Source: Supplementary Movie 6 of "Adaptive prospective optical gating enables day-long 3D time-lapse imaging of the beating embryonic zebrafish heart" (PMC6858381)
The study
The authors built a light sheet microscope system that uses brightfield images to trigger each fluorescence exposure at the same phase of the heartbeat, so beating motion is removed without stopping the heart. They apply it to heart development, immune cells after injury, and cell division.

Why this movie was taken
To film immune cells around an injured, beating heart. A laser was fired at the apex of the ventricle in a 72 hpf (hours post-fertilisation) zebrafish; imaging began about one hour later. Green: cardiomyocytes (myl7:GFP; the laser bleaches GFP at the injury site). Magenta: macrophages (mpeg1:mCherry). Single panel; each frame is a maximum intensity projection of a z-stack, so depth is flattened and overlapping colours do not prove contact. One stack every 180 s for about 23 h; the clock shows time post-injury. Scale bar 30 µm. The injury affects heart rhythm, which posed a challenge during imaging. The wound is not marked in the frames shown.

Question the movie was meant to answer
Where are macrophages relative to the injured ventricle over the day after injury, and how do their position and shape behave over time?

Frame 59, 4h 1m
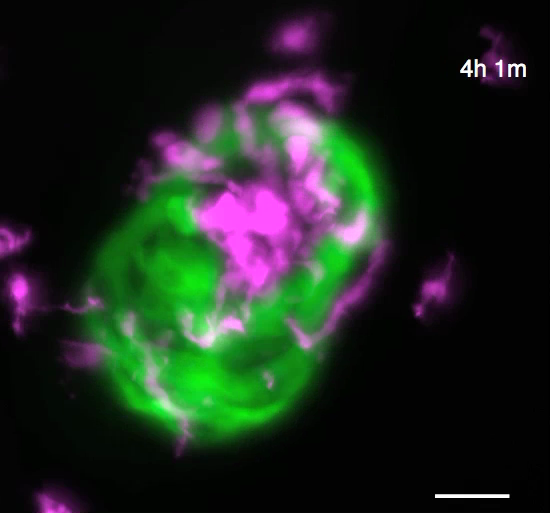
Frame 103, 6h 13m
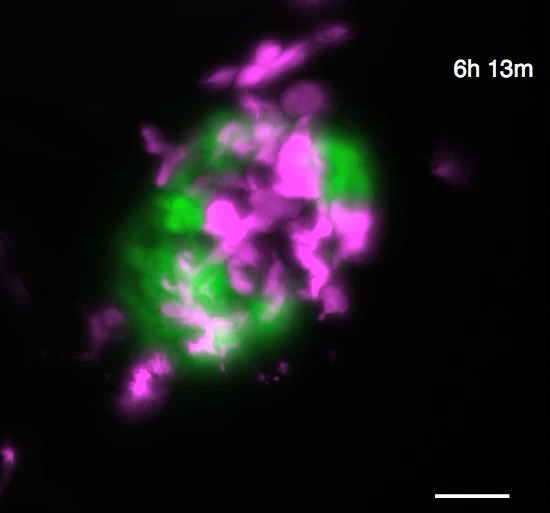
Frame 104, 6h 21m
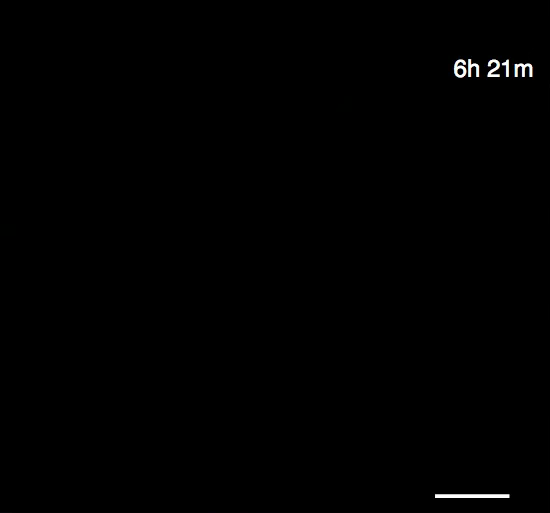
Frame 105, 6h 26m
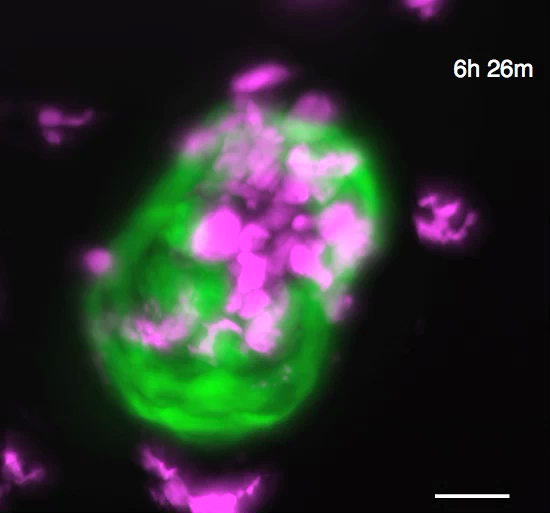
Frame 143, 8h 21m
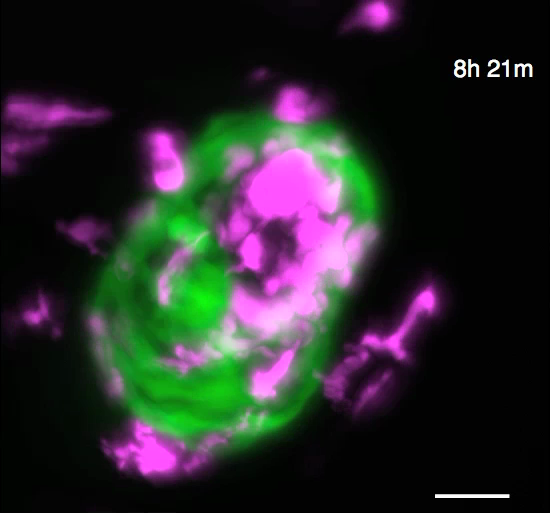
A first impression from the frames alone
A persistent bright myl7:GFP focus at the wound border elongates from a blob into a band. Frames show a small, unusually bright GFP spot at this border by about 3h 43m to 5h. It remains visible through 10h 48m and 11h 39m, and from about 12h 18m it is an elongated band that stays the brightest myocardium nearby to the end. The notes do not discuss it. The rest of the patch rim has no equally lasting focus. Inference: border cardiomyocytes may be thickening, bunching or shortening as they pull toward the gap, a displaced or rounded cardiomyocyte may be reintegrating, or a trabecular ridge may be seen end-on. If it is an active border structure, closure of the patch would be led from one side. A ridge present before injury would be an ordinary explanation.

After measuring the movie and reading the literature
Bright heart-muscle band beside a laser wound
In one injured fish heart, a bright strip of muscle beside the laser wound is already there in the first frame, rounds up, then lengthens and keeps its brightness while the surrounding muscle dims; its growth does not match when the wound shrinks, and an ordinary muscle ridge is the likeliest reading, though untested.

The deciding tests (the fish before injury, single z-planes, a sham myl7:GFP time-lapse) cannot be run with these files, and the finding is one structure in one fish. What follows is what the pixels allow.

The first reader saw a bright spot of heart muscle beside the laser wound and suggested it grows from a blob into a band, perhaps leading closure. The spot is real and lasts the whole movie. From frame 165 its sector of the wound rim, or a neighbour, is the brightest in 292 of 294 frames. But its history differs. In the first frame, 58 minutes after injury, it is already an oblique bar; macrophages overlap it then, but their shapes change and the bar's does not. It is about 18 um long, rounds up to about 15.5 um during frames 36-130, and lengthens gradually to about 23 um. It exceeds its first length in 102 of 105 frames between 241 and 345. Nothing special happens at 12h18m.

Its prominence rises from 1.5 to 2.4 times the median muscle signal, mostly because the rest loses about a third, with an absolute rise of about 20% over the first ten hours. A static ridge does not predict that, and I have no tested cause for it.

Does it lead closure? The GFP-poor patch shrinks mainly between frames 75 and 190, while the wall on the bar's side hardly changes. Later that wall widens by about 45 px, but patch area stays flat and the opposite wall thins. A sideways shift or rotation fits better, though local border activity is not excluded.

The likeliest reading (0.55) is a ridge or fold at the edge of the injured apex. Bright bands beside ovals are present from the first frame in 2 of 2 other injured hearts, and the Movie 8 band lies away from its marked wound. Lengthening repeats in 0 of 2, by eye only. Uninjured hearts with other reporters also show lasting ridges. Slow drift of the gated phase remains possible (0.15): length falls with silhouette area over the long term, but not frame to frame, and did not change at the frame 103-104 jump.

The paper does not discuss the structure in the passages and figures I opened. Budding and bridging of border muscle is already published for this model. Interest is low.

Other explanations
1. Active wound-border structure (cardiomyocytes bunching, budding or protruding): 0.25. For: border cardiomyocytes bud and bridge in this same laser model; the wall on this side, outline to patch rim, widens from 83 to about 130 px after frame 190; lengthening and relative brightening as above. Against leading closure: patch area falls from about 12,600 to 7,300 px between frames 75 and 190, while this wall hardly changes (84, 82, 83, 87, 84 px) and the opposite wall does not widen much either (62 to 64). Afterwards area stays at 7,000-7,800 px while the opposite wall thins from 64 to 38 px: sideways shift or rotation fits better. Local border activity is not excluded.

2. Heart-phase change or slow drift of the locked phase as main cause of lengthening: 0.15. For: jump at 103-104, raw length-area correlation -0.40 (frames 106-458) and -0.62 (130-310), off-phase splitting. Against: length did not change at the jump; frame-to-frame, detrended length does not follow silhouette area (0.006 and -0.17). Silhouette area is only a proxy for phase.

3. Displaced or rounded cardiomyocyte reintegrating: 0.04. Against: starts as a bar of about 18 x 8 um.

4. Macrophage bleed-through: under 0.01.

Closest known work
PMC9616726 (opened, passages read), the nearest: same laser injury, myl7:GFP and gated light-sheet imaging. GFP+ buds arise on opposite sides of the border, invade and join as bridges; lesion 95% regressed by 24 hpi in macrophage-replete larvae. Same: border muscle changes shape over hours. Differs: here one bar is present at 1 h, no bridge was seen, and the projected patch plateaus. Left as new: only the selective persistence and lengthening of a single band, n = 1.

PMC8601713 (opened, passages read): wound-proximal cardiomyocytes protrude and bridge across the GFP-negative wound. Same comparison.

PMC7604347 (opened, passages read): the lesion is a thickened, partly collapsed apex with lost GFP; supports an ordinary edge. No bright band in passages read.

PMC3819623 (opened, passages read): embryonic laser model; no bright focus in passages read.

PMC12019606 (not opened; search summary only): border-zone cardiomyocyte protrusion with macrophages.

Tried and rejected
First tracker hopped between the focus and a lower ridge and was replaced. Macrophage bleed-through rejected. Frame-to-frame heart-size change as driver of length not supported, slow drift still open. Closure led from the band's side not supported. My earlier emphasis on the second focus was narrowed: from frame 165 the main focus's sector or a neighbour is brightest in 292 of 294 frames. Brightness in Movies 7 and 8 is clipped at 255, so no trend can be compared. The patch mask includes macrophage-covered pixels and is a projection. The early second-focus tracker sat on its box edge. Movie 9 is brightfield and not usable.

